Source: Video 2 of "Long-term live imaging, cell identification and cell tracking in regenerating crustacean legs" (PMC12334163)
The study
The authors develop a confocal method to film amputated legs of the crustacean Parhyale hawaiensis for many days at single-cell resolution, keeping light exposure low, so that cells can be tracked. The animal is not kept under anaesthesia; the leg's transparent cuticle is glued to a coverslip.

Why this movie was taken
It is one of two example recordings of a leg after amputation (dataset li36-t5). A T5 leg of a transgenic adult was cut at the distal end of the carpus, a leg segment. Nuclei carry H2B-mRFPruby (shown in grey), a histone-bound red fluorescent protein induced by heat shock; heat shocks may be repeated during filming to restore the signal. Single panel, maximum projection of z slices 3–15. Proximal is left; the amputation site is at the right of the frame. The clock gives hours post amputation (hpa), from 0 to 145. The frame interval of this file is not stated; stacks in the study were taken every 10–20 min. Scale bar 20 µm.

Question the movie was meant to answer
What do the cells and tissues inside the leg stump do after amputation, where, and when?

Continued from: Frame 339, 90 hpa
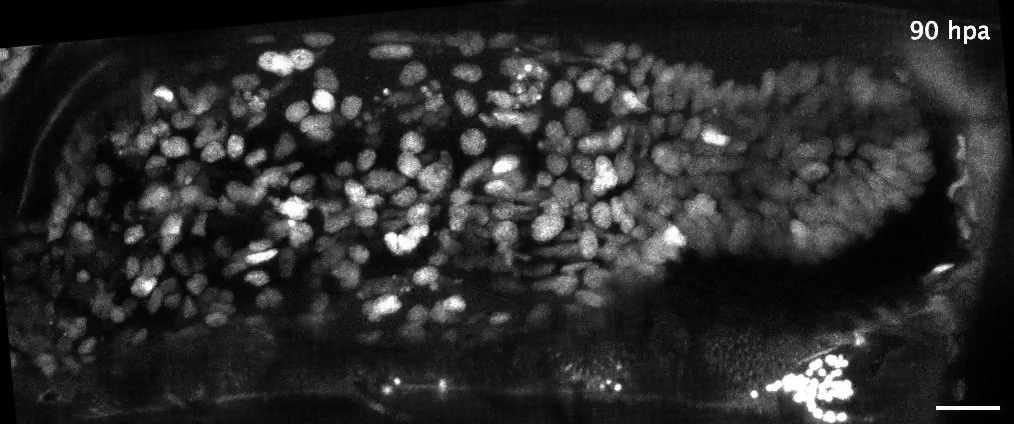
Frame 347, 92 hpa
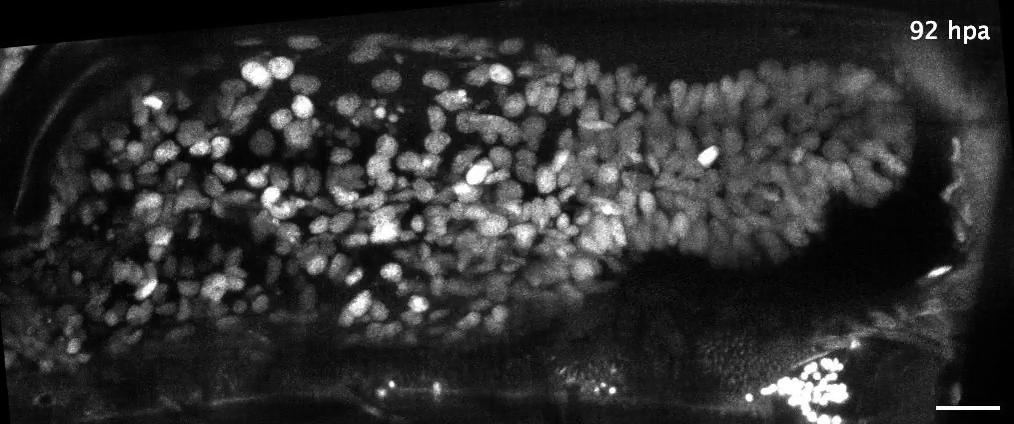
The soft tissue is pulling away from the old cuticle as a connected but unevenly moving mass. From 90 to 92 hpa a large nucleus behind the cap shifts almost 20 µm proximally, the lower cleft deepens by a similar amount, and the tip retreats only about 6 µm. The cuticle's autofluorescent landmarks stay put, so this is tissue movement. Cells behind the cap become more crowded, while the cap keeps its length or lengthens at its base, probably through contraction, with epithelium being drawn in or detaching.

The wound epithelium is also bending. Palisade nuclei line the upper flank more clearly, and from about 91 hpa a step indents the lower distal border. This supports folding, but does not yet establish a leg segment boundary.

Inside the cap, a bright elongated nucleus condenses into a short, intense block by 92 hpa. It may be entering mitosis or dying; no daughters are visible. The apoptotic cluster in the upper distal carpus breaks up into a few specks, consistent with clearance.

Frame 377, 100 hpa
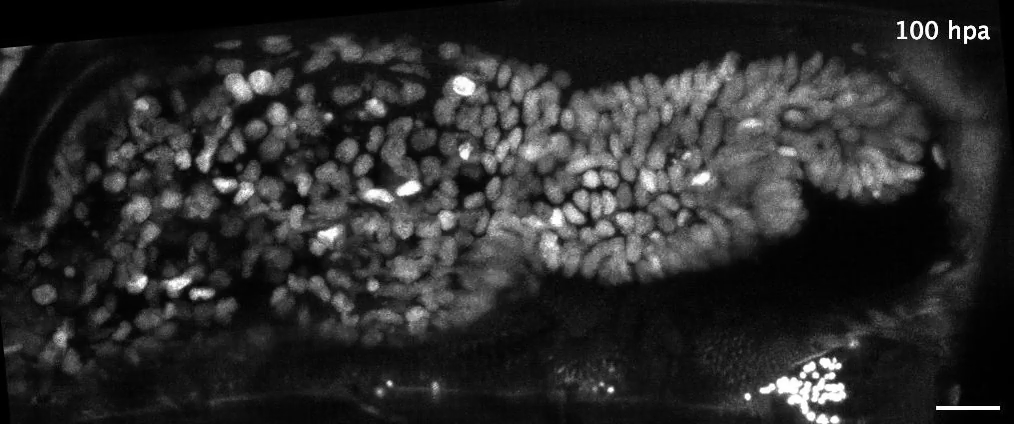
The wound epithelium is folding the bud into distinct parts while its cells divide in a burst. The step in its lower border deepens into a sharp cleft by 98–100 hpa, with nuclei fanning around two rounded lobes. Meanwhile the waist at the bud's base shifts about 30 µm proximally on both flanks. The tip recovers its small retreat by about 95 hpa and then holds, so the bud gains length mainly from its base. The waist and cleft could become the carpus–propodus and propodus–dactylus joints, but nuclei alone cannot establish that.

Mitoses are scattered through the bud. Paired bars beside the new step at 93 hpa, near the cleft at 97 hpa and on the upper flank at 99 hpa fit anaphase, and deeper in the bud a plate at 99 hpa becomes two plates and then two nuclei within an hour. The condensed block from 92 hpa is replaced at 93 hpa by two similar bodies about 13 µm apart, so it probably divided too, though the daughters are soon lost.

Behind the bud, two bright elongated nuclei travel together without dividing. Apoptotic specks beside an intact nucleus at 94 hpa gather into a compact cluster by 95 hpa, probably engulfed. From 97 hpa an elongated nucleus moves back and forth along the old cuticle outside the tip, probably a motile phagocyte, as seen in this space in other Parhyale legs (PMC5079749).

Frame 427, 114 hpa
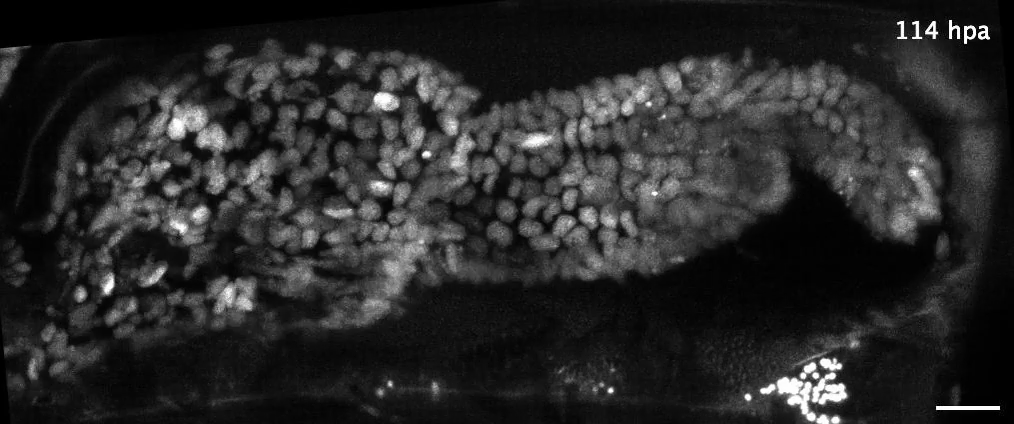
The bud is taking on the form of a jointed leg end, which strengthens the earlier segment reading. By 114 hpa the distal lobe has slimmed and hooked downward like a claw, probably the future dactylus, while the rounded lobe beside it would be the distal end of the propodus. The basal waist moves about 30 µm further proximally, and a bright nucleus behind it retreats about 25 µm. The cleft's proximal edge stays nearly in place, so the presumptive propodus lengthens from roughly 70 to 95–100 µm.

Its cells still divide: bars separate at 101 hpa, a plate at 105 hpa becomes two nuclei by the next time point, and at 108 hpa a plate stands in the dactylus while two parallel bars fit anaphase in the propodus. Crowded, elongated nuclei also give way, mainly after 109 hpa, to rounder ones, in a single upper row by 114 hpa, so columnar cells are probably shortening and spreading. Both new cells and rearrangement may feed elongation; in another Parhyale leg divisions had no preferred direction, which favoured rearrangement (PMC5079749).

A bright elongated nucleus at the waist, if one cell, holds its position while tissue slides past, ending inside the bud. A compact speck behind the waist persists from 109 hpa, fitting a slowly cleared apoptotic remnant.

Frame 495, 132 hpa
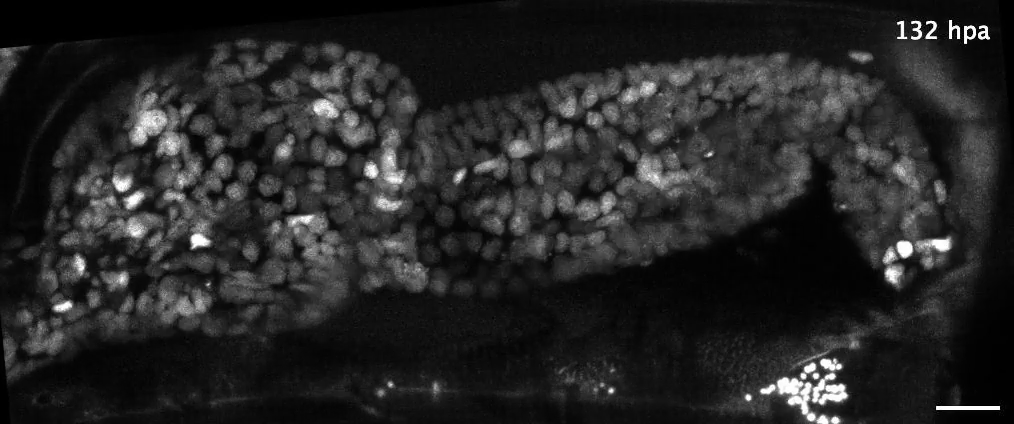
The new leg end is lengthening within the fixed old cuticle mostly by drawing the stump back. From 114 to 132 hpa the waist and a very bright carpus nucleus both retreat almost 20 µm, while a more proximal bright cluster retreats only about 9 µm, so the carpus is compacting and some of its internal gaps fill. The presumptive propodus grows from roughly 100 to 125 µm, and the dactylus points further down by about 14 µm, sharpening the claw-like form.

Narrow nuclei again stand side by side on the upper flank, clearly by 123 hpa and near the waist at 132 hpa, so the spreading of columnar cells I proposed at 114 hpa was temporary or local. Division is sparser but not over: a plate in the propodus at 122 hpa becomes two parallel bars and then two nuclei within an hour. Bright elongated nuclei gather behind the waist, perhaps shaping the joint.

Very bright nuclei appear abruptly in the dactylus at 123–124 hpa, change places between time points, and settle near its tip by 126 hpa. Arriving so fast, they are more likely mobile cells such as hemocytes than local tip cells, although a shift in depth could reveal cells already there. From 124 hpa a few nuclei also lie outside the claw, between it and the old cuticle, probably motile phagocytes.

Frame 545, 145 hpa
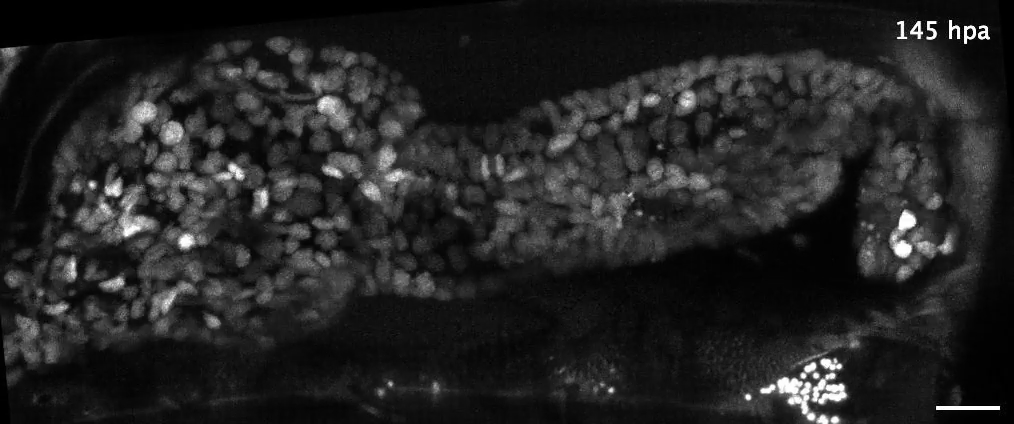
The new leg end now lengthens from its distal side, while the backward pull of the stump has stalled. Carpus landmark nuclei stay nearly in place from 132 to 145 hpa; the waist rocks back and forth by about 8 µm without net retreat, probably from contraction or tilting. Most clearly after 137 hpa, the lobe ending the presumptive propodus advances roughly 10 µm and the cleft apex moves distally with it. This narrows the bridge to the dactylus and steepens its inner edge, so epithelial folding is probably sharpening that joint.

The very bright dactylus nuclei persist but rearrange, remaining compact yet intact, which weakens the dying-cell explanation. At the propodus base, groups of bright elongated nuclei appear, most clearly from 141 to 144 hpa, and change places between time points, probably mobile internal cells passing through the joint. Two close parallel bars there at 145 hpa could be anaphase, but may equally be two of these cells.

Apoptotic-like specks beside the waist are gone by 145 hpa, while others persist in the mid-propodus from about 141 hpa. The recording ends with a claw-like leg end still inside the old cuticle, before any molt.

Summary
After amputation, the stump seals its end, then rearranges, divides and folds its remaining cells into a new leg end inside the fixed old cuticle. Nuclei, probably including hemocytes, fill the wound by 2–3 hpa, and slower distalward movement crowds the distal end until about 35 hpa and stops near 41 hpa. Apoptotic-like fragments appear from about 16 hpa and recur throughout, near and far from the cut. The first convincing mitosis is in the mid-carpus at 38 hpa; several more follow in the carpus at 54–56 and 60–67 hpa, so division starts in earnest about when migration has ended.

By 69 hpa a continuous band of nuclei, probably wound epithelium, caps the stump and starts detaching from the scab. It becomes a columnar dome by 76–82 hpa. From about 83 hpa the carpus tissue retracts and the cap lengthens from its base into a bud, whose epithelium divides from 87 hpa. A distal cleft deepens by 98–100 hpa, and by 114 hpa a presumptive propodus carries a claw-like dactylus. The propodus then lengthens to roughly 125 µm by 132 hpa, with late distal growth after 137 hpa.

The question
The movie answers this partly. When and where the tissue reorganises is clear: cells accumulate at the wound (2–41 hpa), a cap forms (57–69 hpa) and detaches (69–75 hpa), carpus tissue retracts while a bud forms (83–132 hpa), and the bud folds into segment-like parts (98–145 hpa). Division and death are also located: convincing mitoses lie in the carpus at 38, 54–56 and 60–67 hpa, then in the cap and bud, including the epithelium, at 87–108 and 122 hpa, while fragments recur along the whole stump. What the cells are remains unresolved. H2B-mRFPruby does not show cell type, cell contacts or scab, and limited depth and crowding prevent full lineage tracing or division counts here.

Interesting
1. The bud gains much of its length while the carpus retracts and compacts (83–132 hpa). In other Parhyale legs proximal tissue also retracts after the epidermis leaves the cuticle, making room for growth (PMC5079749). I am confident of the retraction, but not its cause. Tracking nuclei through the full depth, with a membrane or myosin reporter and local laser cuts, would separate contraction from recruitment and division.

2. Apoptotic-like breakup occurs far from the wound and during active division, as in the mid-carpus at 84–86 hpa. It could remodel old tissue or signal to dividing cells. Death is likely, its role unknown, and phototoxicity or heat shock could contribute. Caspase staining in unfilmed, unshocked legs and caspase inhibition would test this.

3. Very bright nuclei appear abruptly in the dactylus at 123–124 hpa, move about, and persist as compact bodies near its tip to 145 hpa. Their sudden arrival favours mobile cells such as hemocytes over local tip cells, but a shift in depth could mimic it. My confidence in any one identity is low. Backtracking, DNA quantification and cell-type staining after filming would distinguish these.

